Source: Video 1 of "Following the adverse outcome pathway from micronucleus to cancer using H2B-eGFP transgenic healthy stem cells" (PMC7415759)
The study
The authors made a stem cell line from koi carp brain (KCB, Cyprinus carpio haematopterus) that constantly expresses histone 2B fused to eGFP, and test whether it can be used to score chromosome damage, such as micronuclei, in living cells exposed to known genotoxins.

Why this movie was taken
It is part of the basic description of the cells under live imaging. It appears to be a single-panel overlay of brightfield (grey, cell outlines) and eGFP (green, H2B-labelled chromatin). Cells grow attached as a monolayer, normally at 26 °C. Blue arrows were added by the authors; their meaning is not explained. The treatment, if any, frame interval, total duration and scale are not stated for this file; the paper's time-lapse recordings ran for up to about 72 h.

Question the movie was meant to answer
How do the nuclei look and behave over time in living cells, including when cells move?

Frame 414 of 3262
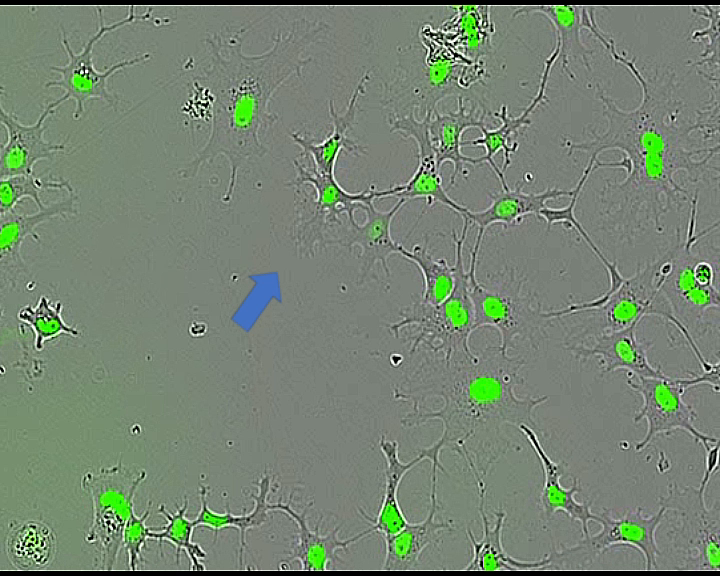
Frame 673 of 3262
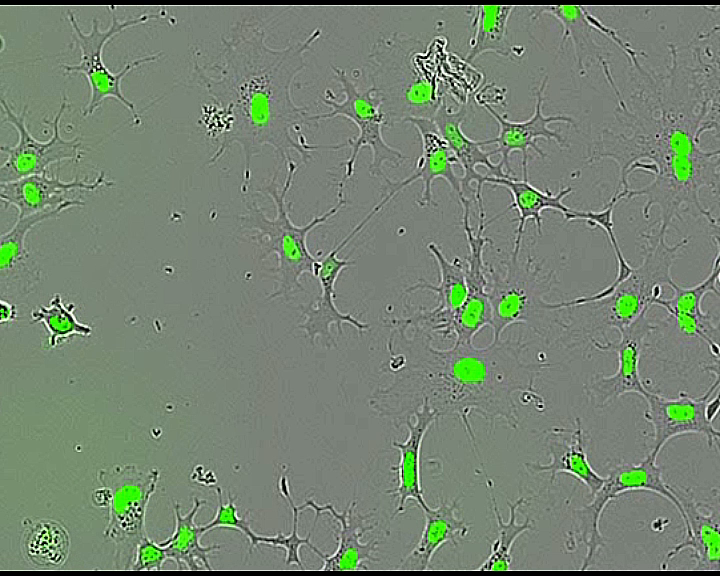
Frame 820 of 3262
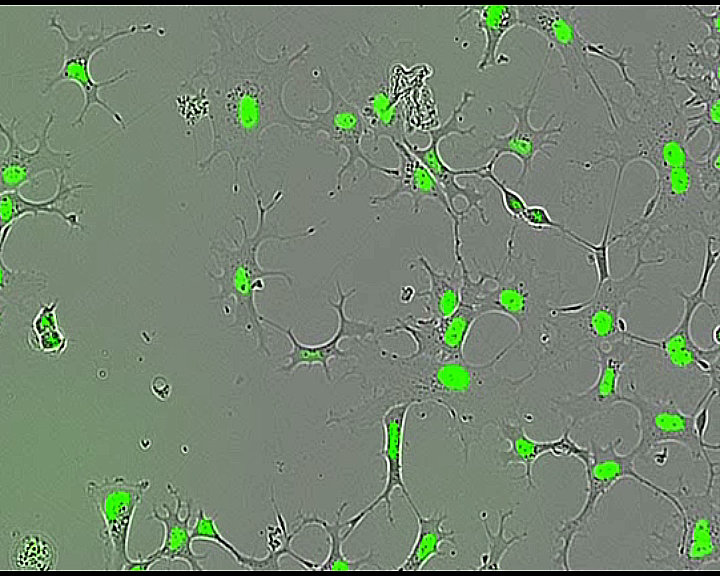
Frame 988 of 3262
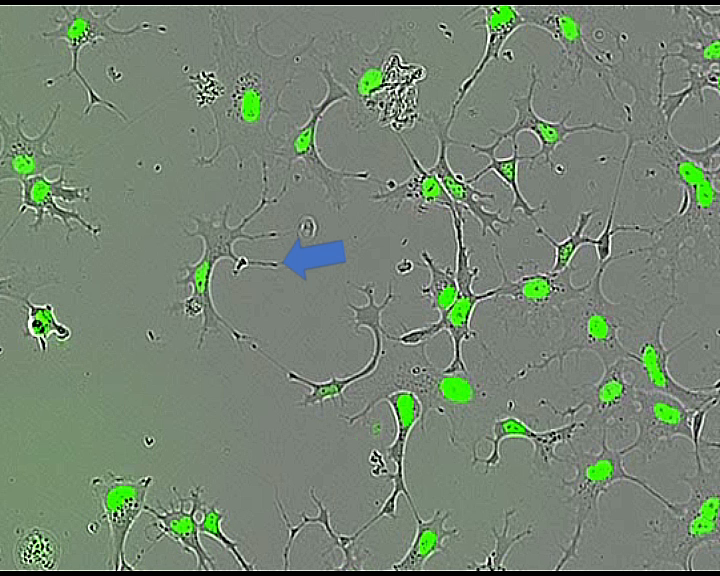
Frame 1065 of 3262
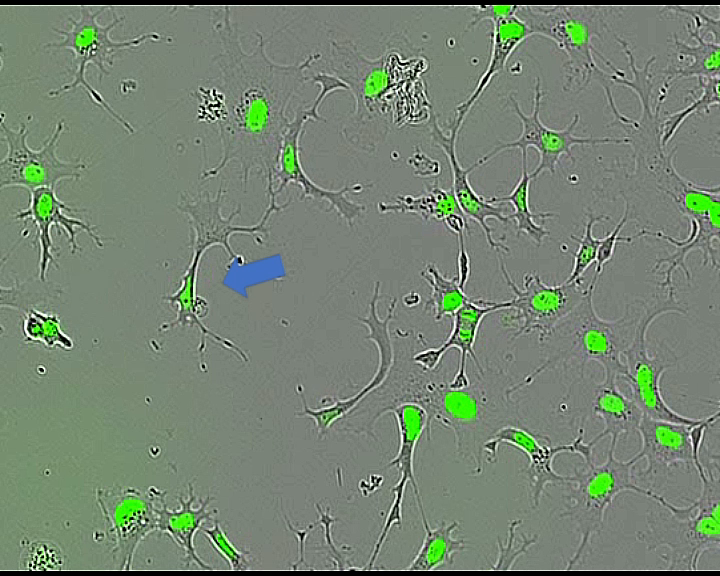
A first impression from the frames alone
Smooth round holes open in or between thin sheets, widen, and leave arms behind: possible cellular dewetting. Small round openings enlarge with smooth arced rims, and the late one thins into strands that part. This suggests that some 'processes' are not grown outward but are what remains of a sheet after holes open. Known work on endothelial cells describes transcellular tunnels that open by dewetting; whether these holes pass through one cell or between two cannot be decided here. The notes treat only the last gap, as rim contraction.

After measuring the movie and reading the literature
Round windows between moving carp brain cells
In two round gaps followed closely between carp brain cells, three of the four small windows that formed them were bays closed off by cell edges and one appeared as a tiny ring at a seam, and both gaps widened after small windows joined.

What is not tested comes first. There is no membrane or F-actin label, no contractility treatment, no scale or frame interval, and window births were not scored blind. The movie therefore cannot show whether a window lies between two cells or passes through one, or what force opens it.

The windows themselves are real. After removal of stage jitter, smooth bright rims persist through many images. Two named windows were followed. Each arises from two smaller ones, and 3 of these 4 begin as open bays that close; the fourth begins as a tiny ring.

The early window is a bay between two arms at frames 301-361 and a closed ring by 469. It does not widen steadily: its area falls from about 815 to 257 px2 by 733. Its neighbour also closes from a bay. The septum between them is lost at 775-781, the joined window widens, and its lower strand parts at about 841-853. Here the arms came before the window, which is the first reader's own condition for refuting it.

The late window supports the first reader better. A tiny ring appears by about 2599-2611 on the seam between the large-nucleus and binucleate cells. A second window closes from a bay, and they join at about 2779-2803. After a flat start the radius rises from 15.9 to 35.8 px, fitted better by an exponential than by a line. Diameter and nuclear separation correlate (r = 0.96), but the first widening, to 2923, happens at constant separation. Its lower boundary ends as a free strand. Among 22 other or overlapping growing ring tracks viewed, at least 4, including this seam ring, lack a clear bay. These speak against bay closure as a general rule, and none is claimed.

Gap remodelling between cells is the best single account (about 0.6), stronger for the early window than for the late one, where opening of a seam under tension is almost as likely. A hole through one cell is less likely but not excluded. Accelerating growth differs from size-limited endothelial tunnels yet does not itself show dewetting.

Similar windows are seen by eye in 2 of 3 other movies, one closing again. The source passages and supplement text, and Figs 1 and 2, do not describe them. Holes that grow and shrink between monolayer cells are known. What is left as new is a record in one fish cell line, of modest interest.

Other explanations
1. A seam between cells opens in a continuous sheet under tension (loosely, tissue dewetting): about 0.28 overall, nearly equal to the best reading for the late window. For: ring at the seam, widening before nuclear separation, accelerating growth. Against: its partner window closes from a bay and the ring lies under a process tip. Accelerating cell retraction would also give the growth curve.
2. Transcellular dewetting (hole through one cell): about 0.10. For: smooth rims, tiny ring births, #41 at the margin of one cell. Against: bays before 3 of 4 component windows; seam position of the fourth; no levelling off, whereas endothelial tunnels reach a maximum near 10 um radius and reseal. Not excluded without membrane label; no scale in this movie, so sizes are not compared.
3. Optical, compression or drift artefact: about 0.02. Rims persist after registration.
Arms left behind by holes: a strand remains in 2 of 2 windows, but in the early window the arms are visible before the window. The shares of arms left behind and arms grown outward were not counted.

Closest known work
Nearest opened: PMC13469578 (keyword passages): modelled spontaneous holes in monolayers, with MDCK experiments cited; same in that holes form, grow, shrink and close between cells; differs in being confluent epithelium and a model.
PMC5490010 (opened at passages): toxin-induced transendothelial tunnels; same round widening rim; differs in being within one cell, size-limited and resealing.
Abstracts only: PMC10959525 (tunnel expansion), PMC4309897 and PMC12527913 (concave gap edges), PMC13237313 (nanotubes by protrusion or cell dislodgement), PMC8185649 (sealing of transcellular holes).
Left as new: only the record of this in carp brain cells, with bay closure, shrinkage, joining and accelerating widening. Nine open-literature searches found no such report; this is not proof of absence.

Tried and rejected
Steady widening of the early window: rejected, it shrank about threefold first. Late onset at 2829: rejected, a ring is visible from about 2599-2611. Saturating growth: no levelling off before the strand parted. Polar tracing of the two late precursors jumped to other edges and is not used; single jumps in the early trace (968 at 457, 717 at 769) are probably tracing errors or joining. Automatic census: fragmentary (8,558 tracks, 48 long), used only to find cases. The saturating and linear fits are practically the same curve. Absolute scale from nuclear size: too loose (median nuclear area 267 to 478 px2 between movies).

